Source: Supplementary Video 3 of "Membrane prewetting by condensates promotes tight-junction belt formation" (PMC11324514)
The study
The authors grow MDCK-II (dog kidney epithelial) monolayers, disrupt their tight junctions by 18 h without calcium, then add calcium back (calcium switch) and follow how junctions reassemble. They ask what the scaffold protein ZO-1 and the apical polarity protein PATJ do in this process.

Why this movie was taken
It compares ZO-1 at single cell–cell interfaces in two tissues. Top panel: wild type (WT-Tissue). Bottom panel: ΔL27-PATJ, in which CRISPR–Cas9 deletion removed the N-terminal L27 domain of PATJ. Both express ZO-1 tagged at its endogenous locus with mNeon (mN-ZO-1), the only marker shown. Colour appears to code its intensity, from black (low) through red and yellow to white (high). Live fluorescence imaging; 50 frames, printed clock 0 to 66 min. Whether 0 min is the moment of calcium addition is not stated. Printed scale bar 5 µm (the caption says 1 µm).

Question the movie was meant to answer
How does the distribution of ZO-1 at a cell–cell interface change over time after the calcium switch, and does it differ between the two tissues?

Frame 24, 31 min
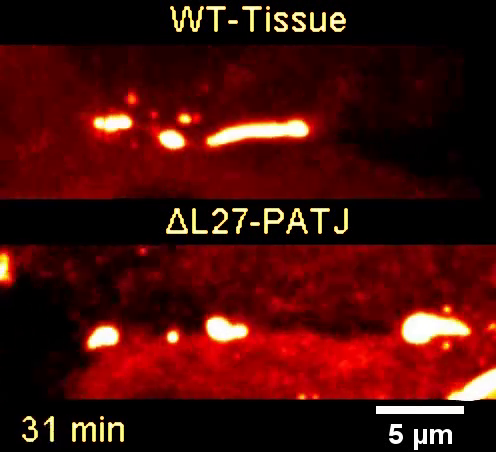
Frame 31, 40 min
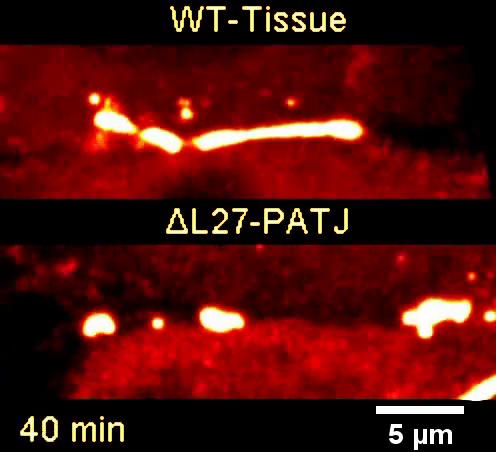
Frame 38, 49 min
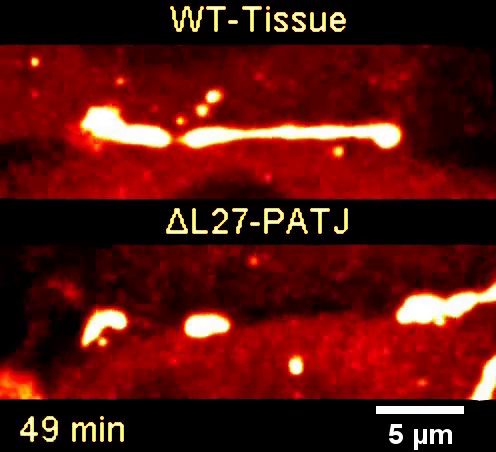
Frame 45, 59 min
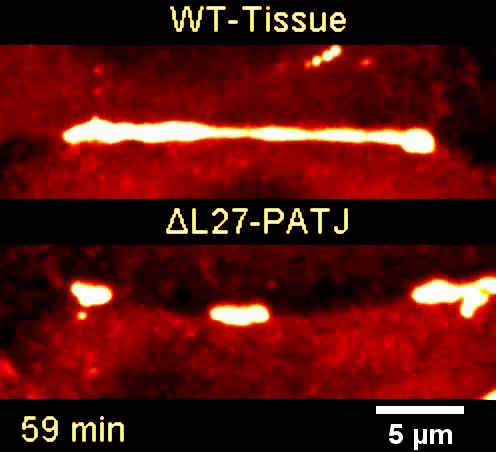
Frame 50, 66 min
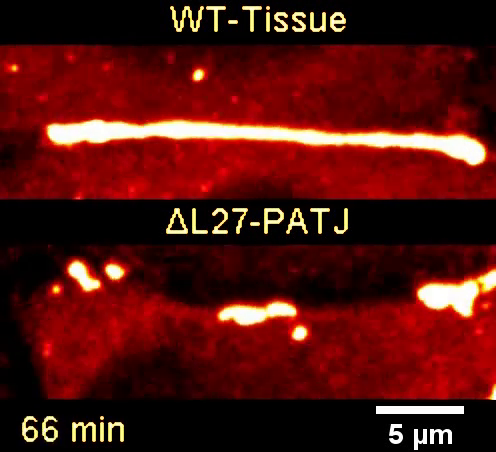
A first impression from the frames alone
The wild-type strand may lengthen by stretching inside, not mainly by adding ZO-1 at its tips. The last break is an internal landmark. From 49 to 56 min the outer segment keeps about the same length (roughly 5 µm) but shifts outward by about 1 µm. The distance from the break to the tip at the cleft grows by roughly 2.5 µm, and a faint neck appears and heals in that same part. Inference: membrane points may be moving apart as the contact expands, with ZO-1 filling the stretched part. This differs from the notes' emphasis on growth toward the cleft and from a simple advancing wetting front. Distances between landmarks do not depend on crop alignment, but break closure blurs the landmark.

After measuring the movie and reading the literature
ZO-1 strands can lengthen from inside
In two of two growing ZO-1 strands measured (one in each of two movies), marks inside one part of the strand moved apart while another part kept its length, so some lengthening is internal; whether the cell membrane beneath is stretching was not tested.

When epithelial cells rebuild tight junctions, ZO-1 gathers into beads that join into a strand. The source paper explains elongation as a condensed front that recruits ZO-1 at its edge. The reader proposed that the wild-type strand lengthens from inside. The deciding tests, bleached stripes and a membrane marker, cannot be run on these files, so the cause stays untested.

The reported measurements hold in the one strand described. In frames 38-43 the outer segment stays near 5 µm and moves outward, the distance from break to cleft tip rises from 218 to 262 pixels, and a neck thins and heals. The constant outer segment argues against image zoom.

The break alone cannot separate stretch from growth at the lip or tip, and in this short window the middle landmarks do not separate. Over frames 36-50 they do: interior gaps widen, and velocity increases along the strand. Rescaling an early profile gives a stretch close to the tip-distance ratio in 20 of 27 frame pairs, but frame 34 fits poorly and a rigid shift does better in 9 of 27. Surrogates rarely match both stretch and correlation, though correlation alone is weak in some pairs; a synthetic tip-only strand returns no stretch. The display is saturated.

Video 2 gives a second strand. Between frames 11 and 15, two interior beads separate from 130 to 190 pixels while the outer bead's distance to the tip goes from 99 to 121. The lengthening part dims by 23% per unit length with the cytoplasm level, yet its total rises by about a quarter, so ZO-1 is also added. Spacing is flat over the last step, earlier growth cannot be assigned, and beads were identified by hand. The upper beads do not separate.

Seen: internal divergence in 2 of 2 strands, but in 2 of 4 regions measured. Not shown: that internal growth exceeds tip growth, or that membrane stretches. Sliding of ZO-1 over a fixed membrane would look similar, and closing gaps require growth at fragment ends.

The paper plots total extension and intensity, with a front model (Figs 2, 4, Extended Data Figs 5, 6). Its Discussion expects stretched gaps to self-heal, but I found no measured internal strain; several other figures were not opened. The nearest opened work beyond it is a review of tight-junction repair and ZO-1 tension. Ten searches of open papers found no landmark tracking in assembling strands. What remains new is that measurement, in two strands. If stripes in both ZO-1 and a membrane protein separate, the contact stretches; if only ZO-1 stripes do, ZO-1 slides.

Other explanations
1. Tip growth only. Predicts fixed interior spacing; spacing grew in 2 of 2 strands. As sole mode 10-15%. As a contributor very likely: lip growth into the break, and addition behind a cap riding the tip, can explain all growth seen in Video 3 frames 38-43.
2. ZO-1 beads slide or flow over a contact that is not stretching (cortical flow, coarsening). Gives the same divergence and thinning; not separable without a membrane marker. About 25%.
3. ZO-1 inserted along the strand pushes beads apart. Total signal rises (for), but the lengthening part dims (against). About 10%.
4. Registration, zoom or tilt. Outer segment keeps its length while the main strand lengthens by about 20% (against); local tilt not excluded. About 5%.
5. Mis-tracked beads in a saturated display. Beads split and profile r alone is weak in two of five pairs (for); matched stretch is rare in surrogates and Video 2 beads are distinct (against). About 10%.
Percentages overlap because modes can combine.

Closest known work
Nearest opened: PMC11324514 (the source). Same movies, total length, added ZO-1, and a stated expectation that stretch gaps self-heal. Left as new: measured separation of interior landmarks in two assembling strands.
PMC7946388 (opened passages, review): Rho flares repair local tight-junction breaks in Xenopus; actomyosin tension stretches single ZO-1 molecules; cites Schwayer et al. on ZO-1 phase separation and flow. Same: thinning, healing, tension. Differs: formed junctions or single molecules.
PMC10970134 (opened passages): models of claudin strands that bend and slide; no ZO-1 strand elongation.
PMC7383227 (abstract only, from search): ZO-1 bears tension.
The originals Stephenson 2019 and Schwayer 2019 did not appear in my searches and were not read; flow in the latter is the most important unread lead.

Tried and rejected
Cytoplasm block matching gave incoherent shifts: no information on cell-body stretch. Shadow position unusable (cropped at panel edge). Uniform stretch rejected: rigid shift better in 9 of 27 fits, and 2 of 4 strand regions do not stretch. ZO-1 amount in Video 3 cannot be tested (saturated). Arc length from mass centroid was inflated by noise and dropped. My first comparison in Video 2 (dimming of 41% over frames 7-15) was replaced by frames 11-15, because early segments were mostly bead. The Video 2 scale bar disagrees with Fig. 2a, so only pixels and ratios are used. No ΔL27 strand here elongates enough to serve as a control.

